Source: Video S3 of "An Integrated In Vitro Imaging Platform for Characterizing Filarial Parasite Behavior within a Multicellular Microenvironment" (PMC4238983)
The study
The authors build an automated microscope platform that follows single infective third-stage (L3) larvae of the parasitic nematode Brugia malayi in the lanes of a silicone (PDMS) chamber, where human lymphatic endothelial cells and dermal fibroblasts can be cultured. They measure the worms' speed, thrashing and position.

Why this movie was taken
It is one of the sample videos for the drug test of the platform. One L3 worm is filmed after exposure to 2.4 mM tetramisole, an anthelmintic drug; other worms had 0 or 1.2 mM. The image is greyscale under halogen light, with no fluorescent marker, through a 2.5x objective and a 0.5x camera adapter. Each lane is 3 mm wide. The paper gives 15 frames per second (about 66 ms apart) and recording cycles of 2 s, which fits the 31 frames here. There is no printed clock or scale bar. Time since drug addition, and whether cells are in this lane, are not stated.

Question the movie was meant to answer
How does an L3 worm move its body, and does it change position, in this concentration of the drug?

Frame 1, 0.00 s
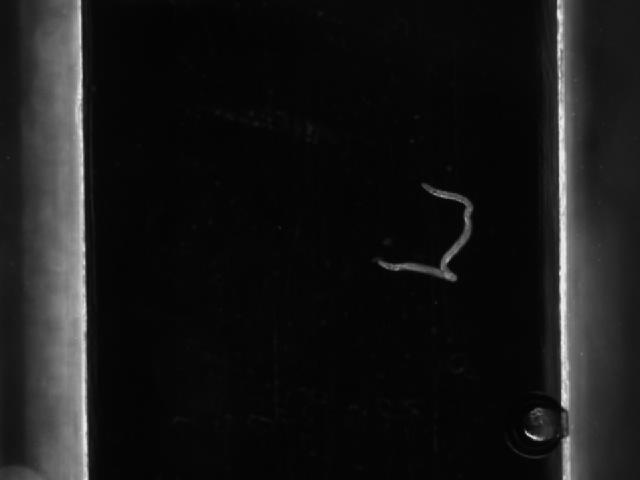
The system is a single infective *Brugia malayi* larva, a muscle-walled tube under pressure inside a flexible cuticle. Longitudinal body-wall muscles pull against this hydrostatic skeleton. In nematodes generally, acetylcholine from motor neurons contracts muscle on one side while GABA relaxes the other, and alternating this along the body produces travelling bends. The same kind of bending can drive both crawling and swimming, as in *C. elegans* (PMC4277086); whether it moves this larva along the lane or only flexes it is what the clip must show.

Tetramisole targets that junction. Its active isomer, levamisole, opens nicotinic acetylcholine receptors on nematode muscle, so muscle on both sides depolarises and contracts. In adult female *B. malayi*, levamisole gives spastic paralysis within a minute, then flaccid paralysis, and movement returns over two to three hours (PMC8280109). The unstated exposure time therefore matters.

At this moment the larva, roughly 1.3 mm long judged against the 3 mm lane, lies clear of the walls. Its muscles are not contracted evenly: the body has one rounded bend and one very sharp fold, where it doubles back or overlaps itself, with straighter stretches between. It is neither a limp, straight rod nor a regular wave. The fold could be a drug-induced local contracture or one instant of an ordinary thrash; a single posture cannot separate these. Head and tail cannot be told apart with confidence.

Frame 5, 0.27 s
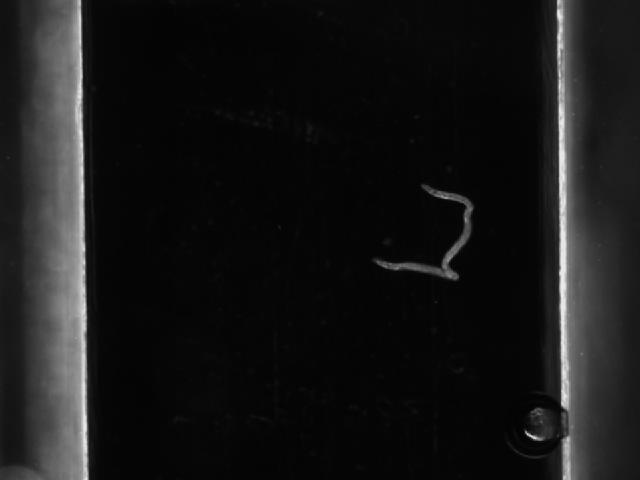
The larva still has some working muscle, but the movement is small and confined to one part of the body. The limb between the sharp fold and its nearer free end opens out: over roughly a quarter of a second its tip creeps outward by about 15–20 µm while the fold edges about as far the other way, and the slight bend near the tip flattens. Drift would carry both the same way, so this is a change of shape, probably muscle easing on one side of that bend or pulling on the other. The limb's apparent lengthening could also come from its tilting into the focal plane.

The other half, with its rounded bend, keeps almost the same posture, and no wave travels along the body. Those bends may be held by sustained contraction, which fits tetramisole's expected action, but a pause between thrashes would look the same over so short an interval. The larva as a whole has not gone anywhere.

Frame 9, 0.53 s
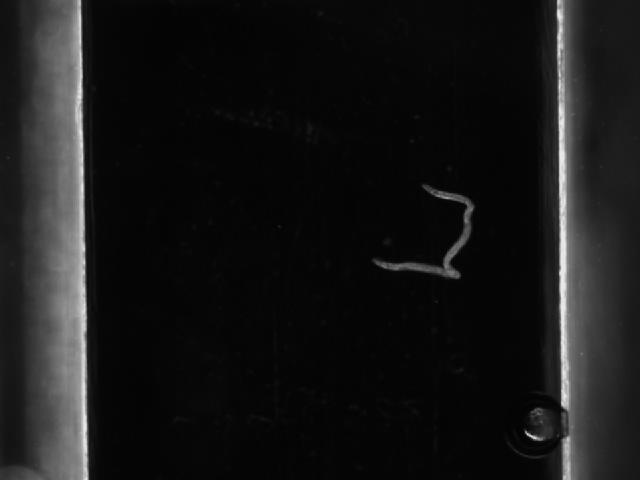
The larva's muscle activity stays local and weak, and it has shifted along the limb. The free tip, which crept outward before, now almost holds still. The fold end carries on outward and now also swings toward the rounded-bend side of the body, in all by roughly 10–15 µm, well under a body width. The limb straightens and levels slightly as its fold end moves.

Because the tip stays nearly put while the fold shifts progressively, drift of the whole worm is unlikely. A small imbalance between muscles on opposite sides near the fold would probably suffice, though passive recoil or slight rolling could contribute.

The sharp fold never opens, and the rounded bend and its free end barely change. This strengthens the case for a held posture with residual twitching, as nicotinic overstimulation could produce, but half a second still cannot exclude a pause. No travelling bend or net displacement is visible.

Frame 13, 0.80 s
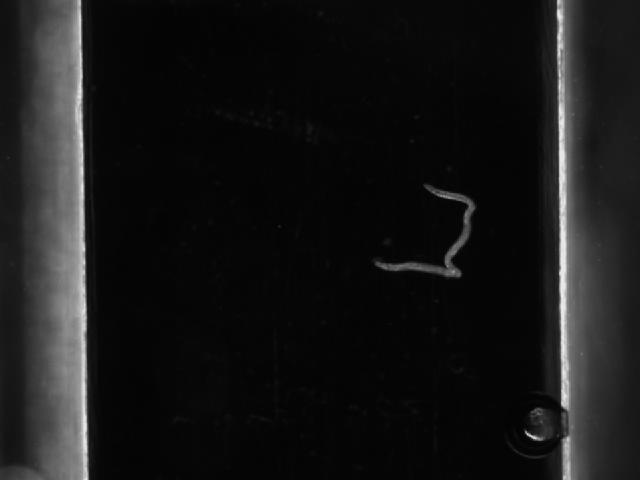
The larva's muscles keep adjusting the sharp fold slowly, without starting a thrash. The fold end continues toward the rounded-bend side by a little under 10 µm. The limb's free end tilts the opposite way by about 5–15 µm and keeps its outward reach. The limb therefore rocks and levels slightly, and the body just before the fold bends into a clearer hook. This favours a true hairpin in the body over two stretches merely crossing, though rolling or tilting could also unmask it.

The other free end, quiet until now, also moves inward by about 10 µm. The opposite sideways motions of fold and limb tip require a shape change or roll; drift alone could not produce them.

Slow creep of a kept posture fits muscle with high tone and little alternation, as expected if tetramisole holds its acetylcholine receptors open. Without an undrugged worm, that cause remains inferred. No wave forms, and displacement remains negligible.

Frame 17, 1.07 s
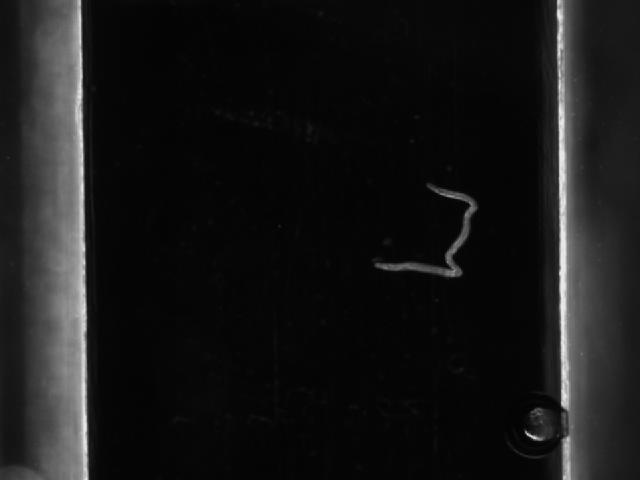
The larva's slow adjustment now reaches the half that had been nearly still. The free end beyond the rounded bend creeps steadily toward the nearer wall by about 15–20 µm, and the bend follows by roughly 10 µm with little change in its angle. The opposite limb's tip does not follow, so uniform drift cannot explain this.

The likely source is the hook next to the sharp fold. Its inner corner shifts toward the rounded bend by about 15–25 µm, and the short stretch between hook and fold separates more clearly from the limb. This strengthens the hairpin reading. A slight loosening there, from a small change in muscle balance, could swing the rest of the body as a nearly stiff unit, although rolling could also contribute.

The bend near the limb's tip flattens a little again. More of the body is therefore involved than before, but no bend reverses or sweeps along it. Persistent tone with weak residual activity still fits tetramisole, and the larva remains essentially in place.

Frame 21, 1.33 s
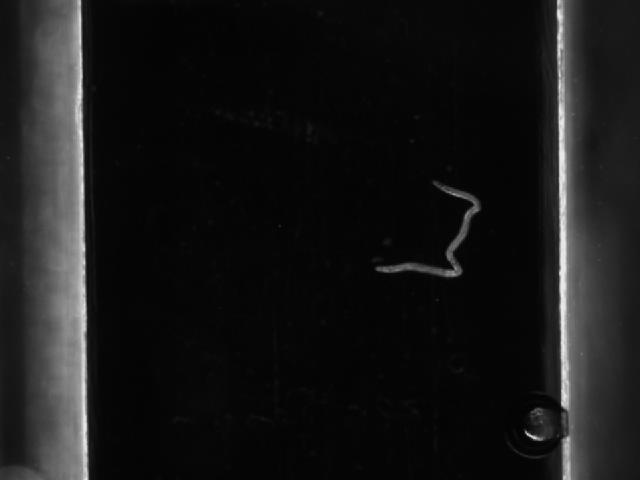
The larva's residual muscle activity now reshapes both halves of the body at once and moves them farther than before. The far free end swings toward the nearer wall by about 40 µm, gathering pace late in the interval, while the rounded bend shifts about 20 µm and gains a sharper crease on the hook side. The end is therefore no longer just carried stiffly by the hook. Muscle near the bend is probably changing its side-to-side balance, although roll could add to the crease.

The opposite limb's tip moves about 25 µm away from that end, steadily, while the fold stays nearly fixed. The fold opens slightly, and the shallow bend about 0.2 mm from the limb's tip deepens as the stretch beyond it swings. These opposed motions exclude simple drift.

Tetramisole, if responsible, has thus not fully locked the muscle, and a rigid spastic hold becomes less convincing than slow, poorly coordinated contraction. The major bends persist without a clear travelling wave, and the larva gains almost no ground.

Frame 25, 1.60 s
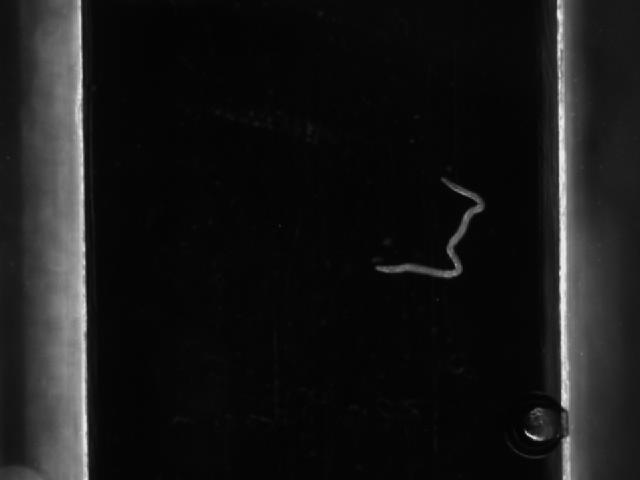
The larva's main action is now to open its sharp fold slowly, and this moves the rest of the body like a lever. The limb on one side of the fold hardly moves, tip included. On the other side, the hook, rounded bend and far end turn together by a few degrees. Movement therefore grows with distance from the fold: the hook and rounded bend each shift about 30 µm, and the far tip about 55–60 µm at a steady pace. The nearly still limb excludes drift.

Muscle on the inside of the fold is probably easing, or the outer side pulling harder, although elastic recoil of cuticle and body pressure could contribute. The lever is not rigid, however. The hook and the rounded bend have also slid along the body toward the far end, by roughly 40 and 20 µm, while keeping much of their curvature. This is the first sign of a bending wave, at only about 0.1 mm/s.

Even the tightest bend is thus not locked, which further weakens a rigid spastic hold. Slow unbending with a creeping wave fits tetramisole-impaired alternation, but a sluggish undrugged larva might look similar. The fold barely moves, so the larva reshapes without clearly travelling.

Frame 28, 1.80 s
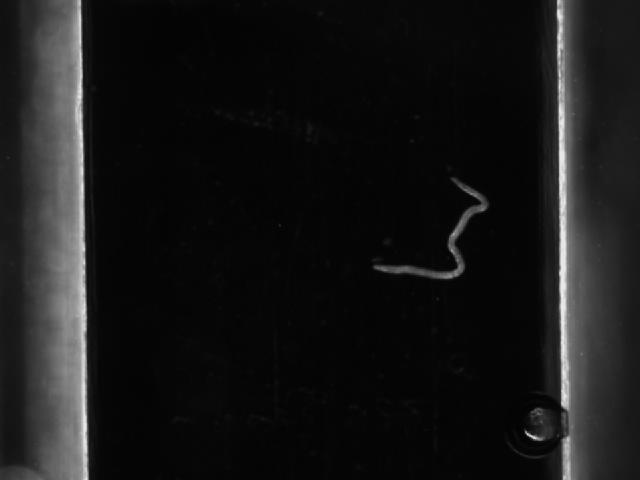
The larva's bending is now clearly spreading along the body rather than only opening at one hinge. The hook and the rounded bend each move about 55–65 µm along the body toward the far end, roughly three times faster than before, at about 0.3 mm/s. The stretch between hook and fold lengthens, the sharp fold becomes a rounder curve, and the far end stretch shortens by about a tenth as its tip swings about 60 µm toward the nearer wall, gaining speed at every step.

Muscle contraction is probably shifting to new positions along the body, as a weak wave directed toward that free end. Tilt of the end stretch or slight rolling could mimic part of this, but the visible body does not get shorter overall. The opposite limb joins in: its small bend flattens a little, its fold end bows outward, and its tip creeps outward by about 15 µm, as expected if the body is pushed the other way or simply straightens.

Some coordination may therefore survive, so tetramisole, if responsible, has not fully paralysed the larva. No bend has reversed, and reshaping still far exceeds net displacement.

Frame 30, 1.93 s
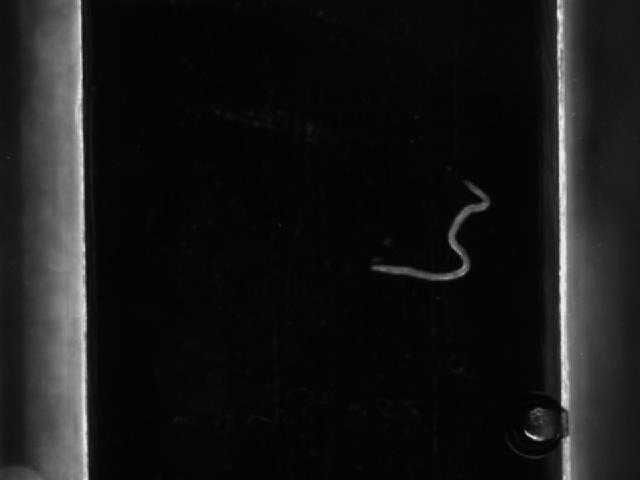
The larva now shows a clearer bending wave, and it is speeding up. The fold, hook and rounded bend all shift along the body toward the far free end, the fold by about 45 µm and the other two by 80–90 µm, which is about 0.65 mm/s. The limb and the hook-to-fold stretch lengthen while the end stretch shortens by about 30%. Total visible length hardly changes, so tilt alone is an unlikely explanation. The far tip swings about 95 µm, more than twice its previous speed.

Body-wall muscle is therefore probably handing contraction on in sequence, which needs some surviving alternation between the two sides. The opposite tip advances about 10–15 µm, against the wave, as weak thrust or straightening would produce.

The earlier held postures now look more like a slow phase than a fixed spastic lock. At 2.4 mM tetramisole this larva still bends, without a full bend reversal and with little net displacement; the drug's share needs an untreated worm to judge.

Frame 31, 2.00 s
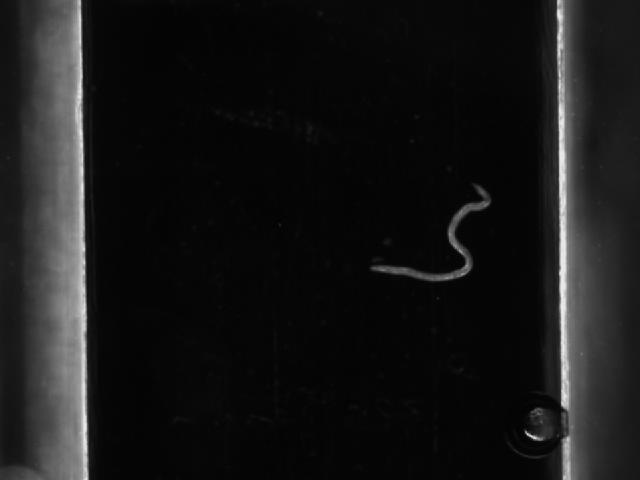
The larva's bending wave runs on into its far end, while the outline of the rest of the body changes little. Hook and rounded bend each advance another 45–50 µm along the body in 67 ms, about 0.7 mm/s, and the fold follows by only about 10 µm. The free tip is drawn in toward the rounded bend by about 55 µm, as fast as in the step just before, and the end stretch loses about 30% of its length.

The rounded bend hardly moves in the lane, because the body is bending and unbending through an almost fixed curve. Small lengthenings of the limb, the hook-to-fold stretch and the next stretch together make up most of what the end loses, and total visible length falls by under 1%. Muscle there is therefore probably still passing the bend on toward the tip. The end looks fainter, so it may also tilt a little out of focus, but tilt is not needed to explain the shortening.

The clip thus ends with the larva moving, not paralysed. Over 2 s it bends slowly and unevenly, then faster, and stays in the same part of the lane. Whether tetramisole caused that sluggishness needs the untreated worms.

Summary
The larva moves by letting body-wall muscle bend a pressurised, elastic tube. Tetramisole should hold that muscle's acetylcholine receptors open and favour spastic paralysis, but this worm was not paralysed. From 0 to about 1.07 s it kept a folded posture and changed slowly, by tens of micrometres or less. From 1.07 to 1.60 s both halves changed shape, the fold opened, and the far end swung as a lever. By 1.80 s the fold had become a smooth curve. From about 1.4 s the hook and the rounded bend, which curve to opposite sides, travelled together along the body toward the far end, with the widening fold following more slowly. The wave sped up from about 0.1 to 0.7 mm/s. Visible body length stayed nearly constant (within a few percent) throughout, so the far end's late shortening is mostly the bend running into it, with at most a little tilt. The early fold was therefore probably one phase of movement rather than a fixed contracture. The drug's share in the sluggishness remains inferred.

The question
Partly answered. The larva moves by slow, uneven bending that speeds up late. The 0.00 and 0.53 s frames show near-stasis, 1.33 and 1.80 s show the fold opening, and 1.80 and 2.00 s show bends displaced along the body. No bend completes a full cycle. The far tip ends about 320 µm from its start, the opposite tip only about 60 µm. The body's centre shifts roughly 50 µm, a few percent of body length and attributable largely to reshaping, so there is no clear travel within 2 s.

The paper's other clips put this in scale. Between successive frames this larva changes about 3–5% of its outline for most of the first second and at most about 28% near the end. The worm at 1.2 mM changes about 33% in a typical frame (19–68%), and its free end sweeps right across its body. The worm in the example clip changes about 65%, reverses its bends within a few frames and shifts by about a quarter of a millimetre; its drug exposure is not stated. The ranking fits stronger suppression at the higher dose. With one worm per clip, no declared untreated control and unknown exposure times, it cannot show how much tetramisole changed movement.

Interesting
1. Two bends of opposite sign travel together, and a third follows, while the limb beyond the fold keeps its small bend about 0.2 mm from its tip. Alternation between the two muscle sides may survive this dose in part of the body and be weak in the rest. Moderately sure; rolling interferes. Curvature maps from longer, two-angle recordings across doses and exposure times would test it.

2. Near-stillness gives way to faster bending, and the fastest moments reach the slow phase of the 1.2 mM worm. Activity may come in bouts, so a 2 s sample could mislabel a worm as paralysed. Adult female *B. malayi* recover from levamisole paralysis over two to three hours (PMC8280109), so partial recovery is another possibility. Low confidence from one transition. Continuous filming of treated and untreated larvae, timed from drug addition, would show whether the drug lengthens pauses or slows each bend.

3. The far end swings widely, while the opposite limb stays fairly straight and its tip advances about 30 µm against the wave from 1.60 s on. This could be weak forward thrust with that tip as the head, a backward-crawling pattern, or uneven drug effect. Low confidence. Higher magnification to identify the head, plus tracking of wave direction and thrust with and without drug, would separate these.

